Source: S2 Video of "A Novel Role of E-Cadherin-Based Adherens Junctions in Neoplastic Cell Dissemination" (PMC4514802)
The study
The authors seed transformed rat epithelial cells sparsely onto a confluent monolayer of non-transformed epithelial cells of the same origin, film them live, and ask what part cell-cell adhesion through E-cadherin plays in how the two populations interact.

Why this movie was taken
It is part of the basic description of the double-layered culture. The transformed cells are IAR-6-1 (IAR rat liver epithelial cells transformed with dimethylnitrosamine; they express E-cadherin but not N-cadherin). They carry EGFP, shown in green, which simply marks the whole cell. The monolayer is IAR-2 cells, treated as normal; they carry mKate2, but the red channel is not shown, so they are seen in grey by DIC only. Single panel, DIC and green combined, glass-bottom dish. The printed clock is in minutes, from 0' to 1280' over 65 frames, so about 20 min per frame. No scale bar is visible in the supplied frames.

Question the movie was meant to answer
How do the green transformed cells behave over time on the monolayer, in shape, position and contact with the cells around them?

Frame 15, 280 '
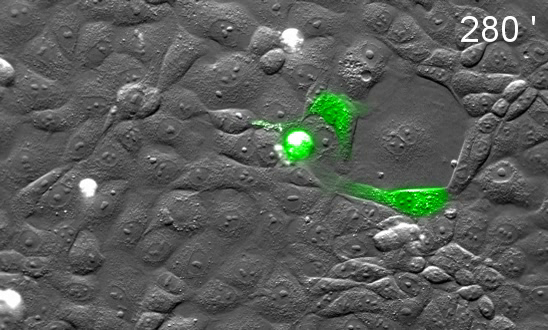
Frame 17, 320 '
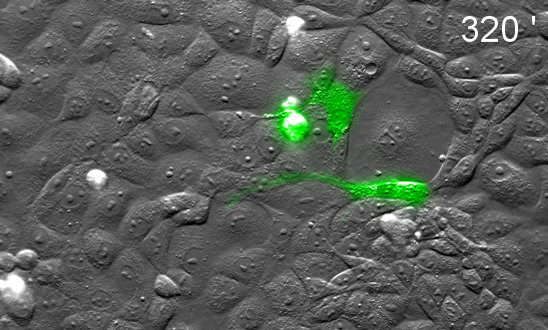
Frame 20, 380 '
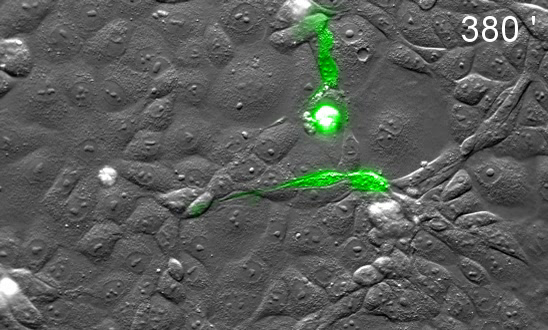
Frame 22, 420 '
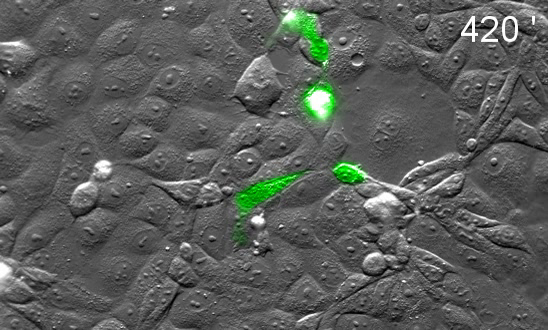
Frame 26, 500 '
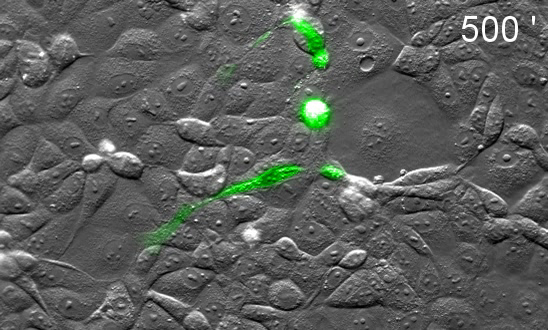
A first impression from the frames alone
A spherical IAR-6-1 cell survives for about 620 min, then respreads: resting on top, or a reversible cell-in-cell state?. Seen: the cell is a smooth, bright, undivided sphere from 260'. It shows a skirt and lobes from 880-900' and clear arms by 980-1000'. In close-ups from about 500' to 820' it sits inside a granular zone that looks like the perinuclear cytoplasm of one IAR-2 cell, with a small nucleolus-like body close by, and it drifts with that region. Established: entosis between epithelial cells needs cadherin adhesion and gives a round, viable inner cell that can die, divide or escape. Inference: the sphere may simply rest over an IAR-2 nucleus, or it may have been partly or fully enclosed and then escaped. Its high refractility favours a position on top. Either way, a dormant, long-rounded state followed by polarisation is not covered by the background.

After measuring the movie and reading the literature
Round transformed cell rests, spreads, then fragments
One transformed liver cell stayed as a ball on or in a sheet of normal cells for about six hours, put out flat arms and then appeared to break up; its height in the sheet cannot be seen, but nothing shows that a normal cell had swallowed it.

This is one cell in one movie, and its height in the cell sheet was never recorded: there is no z-series and no red channel. Whether it lay on top, in a dent, or inside a normal cell cannot be settled here.

What is seen: at the start the cell is already lobed, refractile and blebbing, never flat, so 're-spreading' is not shown. Blebs persist to about 400'. It is a clean ball in 20 of 20 frames from 480' to 860', about 380 min rather than 620. Before settling it travelled about five diameters against the local sheet, with a median step of 12.8 px per 20 min; afterwards its net movement was about 8 px, although single steps of 11-12 px continued. From 880-900' it put out a skirt and then arms, reaching 64 px at 1100' after a retraction at 1000-1020'. The core shrank from 24.9 to 17.1 px, with rebounds, which favours one cell over a hidden second one.

The first reading stopped too early. At 1120-1180' the spread part separated, beaded and lost its green, leaving a small refractile remnant. That looks like death, but no death marker exists.

What the sister movies add: in 2 of 2 side-view movies, one cell each, the body stands about two to three layer thicknesses above the sheet with cap red within 3 grey levels of background. S6 pushes a thin foot under the sheet, and S5 goes from a round spot to a spread cell at substrate level. Fig 3B shows lateral junctions low on a protruding cell. These support resting or cupping. They do not prove it for this cell, and 0 of 5 movies repeat its whole sequence. S7 shows breakthrough but not the earlier shape. Mutant S10 stays round but lasts only 190', too short to serve as a control. The authors caption this movie as migration over the sheet, so the arms may lie above it; I put insertion at 55%.

The paper already reports mostly round cells, idle periods, cupping and invasion by pseudopod. Fig 2B contains this cell unmarked and stops at 800'. A similar wait-then-insert sequence is known for melanoma on endothelium, and reversible entrapment in a normal cell is published too.

I conclude that this is a single case of a described behaviour, with an undescribed break-up at the end. Enclosure followed by escape is possible but unlikely. Causes are untested.

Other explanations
1. Full enclosure and escape, entosis-like: about 7%. For: E-cadherin-positive pair; little net movement relative to the sheet at 500-860'; escape of live inner cells is known. Against: early travel over the sheet, no entry event seen, strong refractility, no cap signal in 2 of 2 sister cells. A rim or crescent nucleus was looked for, but green pixels are blanked in that plane, so its absence is no evidence. Not excluded.
2. Partial cupping: part of the best explanation; the paper states it for S6 (Fig 4B).
3. A second hidden IAR-6-1 cell makes the arms: about 10%. For: two-part body at 1060-1120', two-lobed start, and core shrinkage is not monotonic. Against: core shrinks overall as the arm grows and no green cell approaches at 860-900'. Mass balance could not be run because the core is saturated.
4. Stalled mitosis: about 5%. For: smooth sphere. Against: 380 min or more, blebbing before, no two daughters clearly seen. No chromatin marker, so untested.
5. Display or focus artefact: the arms and roundness are real since surrounding DIC stays sharp; internal detail is lost to saturation.
6. Stressed and slowly dying throughout: for, blebs at 0-400' and final break-up; against, organised arms for about 200 min. Compatible with the best explanation.

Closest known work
Nearest: PMC4514802, the source (opened): same cells; round residence, inactive periods, pseudopod, spreading. Left over: one cell's roughly 380 min rest before spreading, and its break-up afterwards.
PMC4266671 (opened, passages): uveal melanoma cells sit nearly still on endothelium, probe, insert at junctions, project underneath. Other cells; no fragmentation in the passages read.
PMC8885815 (opened, passages): ROCK-dependent reversible entrapment of MDA-MB-231 in non-transformed RPE1, resolving within hours; nearest to the enclosure reading, which it makes non-new in kind.
PMC9102690 (review, opened, passages): entotic cells viable for many hours; 12-18% released in MCF7 and MCF10A.
PMC5505699 (opened, passages): entosis in adherent epithelium; most inner cells die.
PMC7026421 (opened, passages): some entotic cells escape unharmed and divide.

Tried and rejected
Core circularity: useless (0.1-0.5 even for the clean sphere, from jagged compression edges). Replaced by the green outline ratio, which detects the arms but also rises when another green cell touches. First motion estimate with few tiles replaced by a check. Red plane as clean DIC for a host rim: green pixels are blanked, so uninformative. Mass balance of green: core saturated. Window green sum is contaminated by other green cells before about 620', so used only after 1000'. Frame repeats: none, frame differences 19-27. Mutant S10 as an absence control: rejected, too short (190').

